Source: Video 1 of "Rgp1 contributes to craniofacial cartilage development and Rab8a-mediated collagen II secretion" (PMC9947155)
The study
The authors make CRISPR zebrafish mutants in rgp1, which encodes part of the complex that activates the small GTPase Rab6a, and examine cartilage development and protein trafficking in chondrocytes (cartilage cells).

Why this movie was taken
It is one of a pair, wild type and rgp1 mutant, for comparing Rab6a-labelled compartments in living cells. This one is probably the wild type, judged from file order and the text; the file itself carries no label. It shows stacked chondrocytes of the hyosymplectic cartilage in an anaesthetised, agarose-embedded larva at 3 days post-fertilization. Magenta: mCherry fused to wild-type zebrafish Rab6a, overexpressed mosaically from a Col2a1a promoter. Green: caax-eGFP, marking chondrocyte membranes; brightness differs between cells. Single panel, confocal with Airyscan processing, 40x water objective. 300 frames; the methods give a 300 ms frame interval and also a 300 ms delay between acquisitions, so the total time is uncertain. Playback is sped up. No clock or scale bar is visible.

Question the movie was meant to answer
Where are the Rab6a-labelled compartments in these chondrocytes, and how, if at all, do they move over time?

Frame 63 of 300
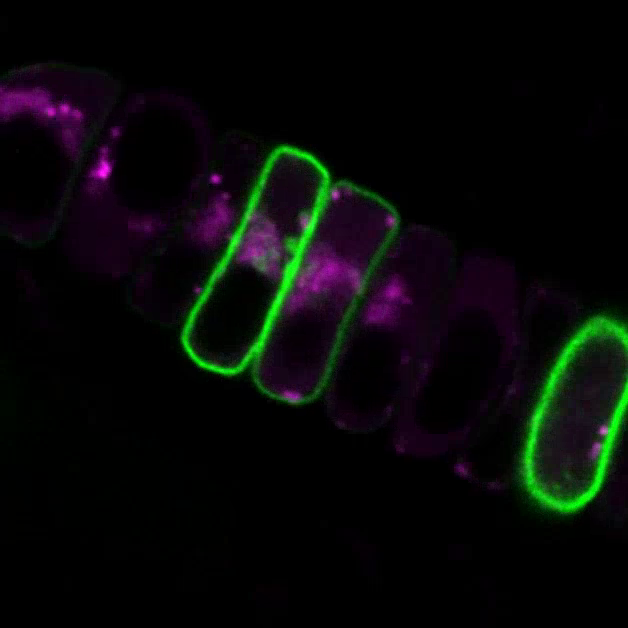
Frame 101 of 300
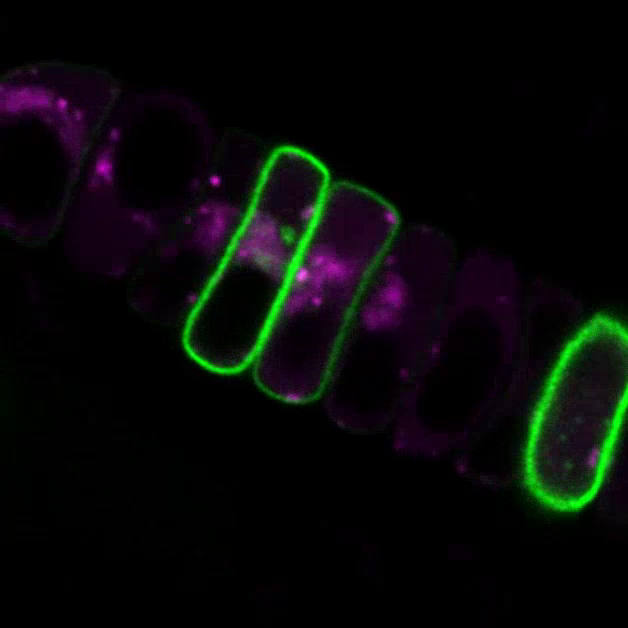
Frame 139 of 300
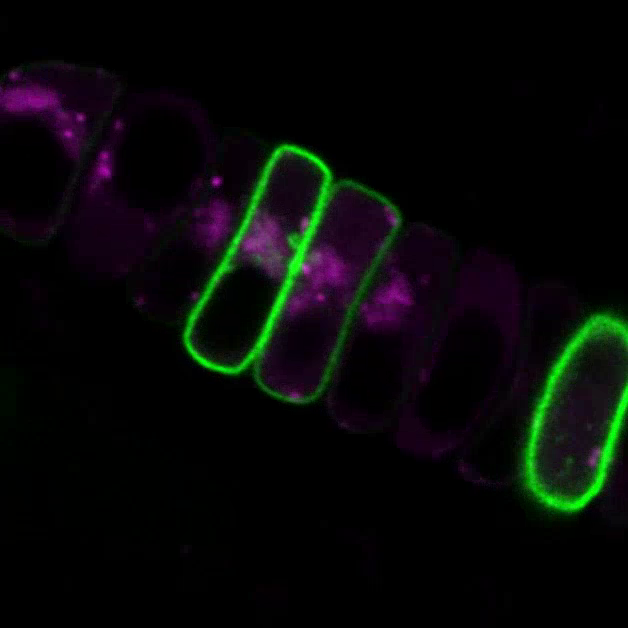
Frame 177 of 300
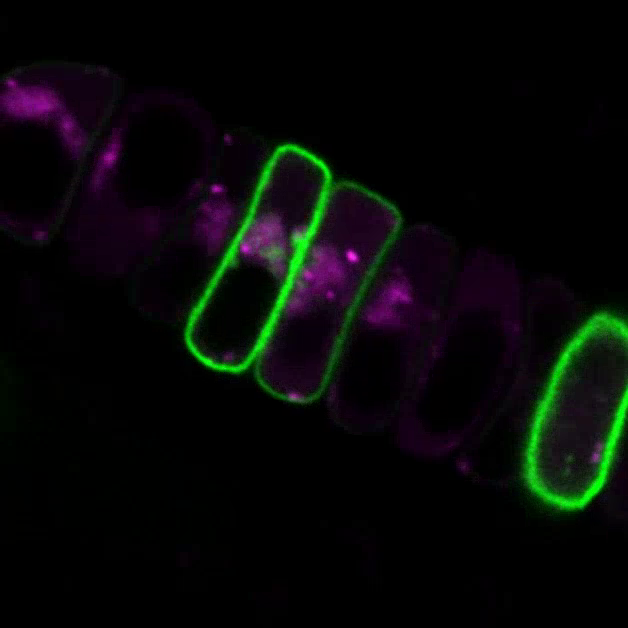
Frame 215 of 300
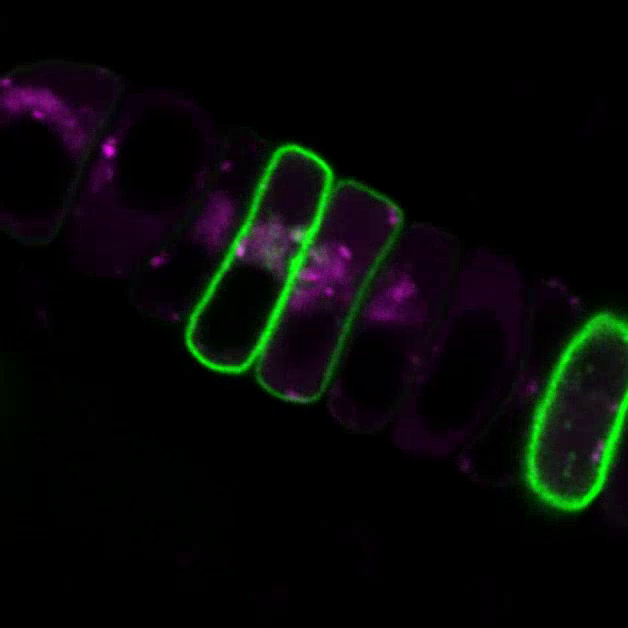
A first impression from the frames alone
A caax-eGFP organelle and a Rab6a compartment meet, stay together for about 100 frames, part and rejoin, then separate. The frames show a caax-eGFP body with little Rab6a separate from a Rab6a compartment on the same border (frames 77-163). The two overlap from about frame 177, part and rejoin around frames 227-240, and are separate again by frames 282-300, when a compact caax-eGFP body remains with little Rab6a. Rab6 is known to act mainly at the Golgi/TGN and on exocytic or retrograde carriers. A long, reversible association with a plasma-membrane-derived organelle is therefore unexpected for a carrier simply passing by. Inference: this could be a recycling-endosome to Rab6a-carrier contact where membrane or cargo is exchanged without full fusion. A retrograde endosome-to-Golgi hand-over or a transient shared tubule is also possible. The Rab6a compartment already looks partly caax-eGFP-positive before the meeting, so the two may have exchanged material earlier. Weak points are the single section, bleed from the bright membrane, and uncertain identity of the late body.

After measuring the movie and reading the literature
Two cell compartments meet, part, and meet again
In one living zebrafish cartilage cell, a compartment carrying the cell-membrane marker and one carrying the trafficking protein Rab6a overlap at one spot, come apart, overlap again and separate, with no sign that either kept the other's label; whether they physically touch is untested.

This is one pair of compartments in one cell. Whether they touch, whether the caax body is an endosome, and whether cargo passes need z-stacks, markers and a cargo label; none can be tested in this single-plane movie.

Chondrocytes ship large amounts of collagen, and Rab6a marks part of that route. In the brightest caax-eGFP cell, a caax body sits against the side membrane beside the Golgi-like cluster, while a Rab6a body slides along the same membrane above it.

The sequence is real. A membrane-aligned kymograph and tracking show the bodies mostly 17-36 px apart for frames 1-171. At 172-178 the Rab6a body slides onto the caax body. They overlap at 178-226, part at 228-236 when the caax body runs up the membrane and dims, overlap again at 237-263, and separate from 277-278. Colour correlation goes from -0.18 to 0.85, down to 0.26, up to 0.86 and back to -0.19. Membrane bleed cannot do this. "About 100 frames" is better stated as roughly 75, in two bouts.

The meaning is less sure. Neither body kept the other's label afterwards, which argues against lasting full fusion and gives no support for membrane exchange; slightly raised values during the short parting do not persist. The faint green in the Rab6a body before the meeting is near crosstalk level.

Evidence on coupling is mixed. The caax body lives near this site and makes a similar excursion before Rab6a comes, and time-shifted tracks give on average 49 frames within 6 px against 74 observed (5 of 281 shifts as many). But at 3 px no shift reaches the observed 43 frames, the caax body's resting place moves about 6 px to the overlap spot, and in frames 178-194 the two move together. That match is lost at 204-226, and co-motion elsewhere is no more consistent than before the meeting. Different depths remain possible, since the green fades at 263-276 while the red holds. The late caax body may be another one.

My preferred account is a shared cortical site used by two separate compartments, with reversible docking possible but unproven. I found no second example: 0 of 1 other movie and 0 of 1 other bright cell, by a crude search.

The paper measured only Rab6a distance and speed; Fig. 2B confirms this field is wild type. Nearest in print are RAB6 vesicles pausing at melanosomes; recycling endosomes joining and leaving Golgi stacks and endosomal kiss-and-run are also known. What is new is only this pair, in a living chondrocyte.

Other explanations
Percentages can overlap; they are my judgement.

1. Reversible docking or kiss-and-run of the two compartments (~35-40%).
- For: ~1 px overlap and matched movement at 178-194; two bouts; the caax body returns onto the Rab6a body; more 3-px closeness than any time shift.
- Against: co-motion inconsistent between stretches; no retained label. Peripheral Rab6a and lipid-anchored caax report lumenal cargo poorly, so cargo exchange is not excluded.

2. Projection: bodies at different depths in one section (~25%).
- For: the caax body dims when leaving at 229-235 and fades at 263-276 while Rab6a stays steady; single plane.
- Against: ~1 px alignment for 17 frames and two bouts.

3. Bodies replaced by others.
- Tracks look continuous through 171-227 and 237-263 (~10%). The caax body dims to about a third at 229-235, so its return is not strictly proven to be the same body.
- Late caax body at 277-300: appears below as the earlier green had faded; ~35% a different body.

4. Caax body is a membrane fold. Against: it detaches as a closed oval at 68-100. ~10%.

5. Bleed, saturation or video chroma blur. Excluded as the cause, and the colours separate again at the same site.

6. Retrograde hand-over to the Golgi or a shared tubule: none seen, not testable here (<10%).

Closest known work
Nearest: PMC5474736 (opened): RAB6 vesicles slow and pause at melanosomes for 5.4 s on average; a movie legend calls it "long-lasting and intimate association"; ELKS promotes docking. Same: prolonged stay of a Rab6 carrier at another organelle. Differs: cultured melanocytes, different partner, cargo delivery shown.
- PMC7202783 (opened): recycling endosomes separate from and re-associate with Golgi stacks, and with each other. Differs: Golgi-stack partner, Rab11 and Golgi markers.
- PMC13408501 (opened): free recycling endosomes repeatedly attach to and detach from Golgi stacks in HeLa cells; Rab6a used as a TGN marker.
- PMC9359993 (opened): Rab11 and Rab5 vesicles kiss-and-run on sorting endosomes with 4 or 7 s periodic residence. Differs: Rab11/Rab5 vesicles, not Rab6a.
- PMC10602379 (opened): Rab6-to-Rab11 transition on one compartment over hours; not a reversible encounter.
- PMC6605799 (search abstract only): RAB6 carriers go to exocytic hotspots.
What is left as new: one example of this pair of labels meeting twice and separating, in a chondrocyte of a living fish. None of the papers found shows that.

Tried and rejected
- Automatic search for co-located green/red puncta: dominated by crosstalk, since it flags cells without evident eGFP; discarded. The stricter version still mixes in membrane edges; guide only.
- First time-shift test used 13 shifts (29-65 frames) and looked like plain chance; the full set of 281 shifts is less favourable to that reading: 5 of 281 at 6 px, 0 of 281 at 3 px. My earlier wording was too strong and is corrected here.
- Co-motion as proof of tethering: rejected, even with jitter removed, because it is inconsistent.
- Label transfer: none detected; the measure clearly registers overlap (about 9 to 131), but transfers below ~5-10% of the caax body's signal (my estimate) would be missed.
- Green centroids at 266-272 and red centroids after 284 are unreliable (dim or empty); not used for the sequence. A few of the 6-px frames at 265-275 rest on them.
- Seconds: interval is 300 or ~600 ms per frame; Fig. 2C time stamps step by 2.7 s, which fits ~300 ms.

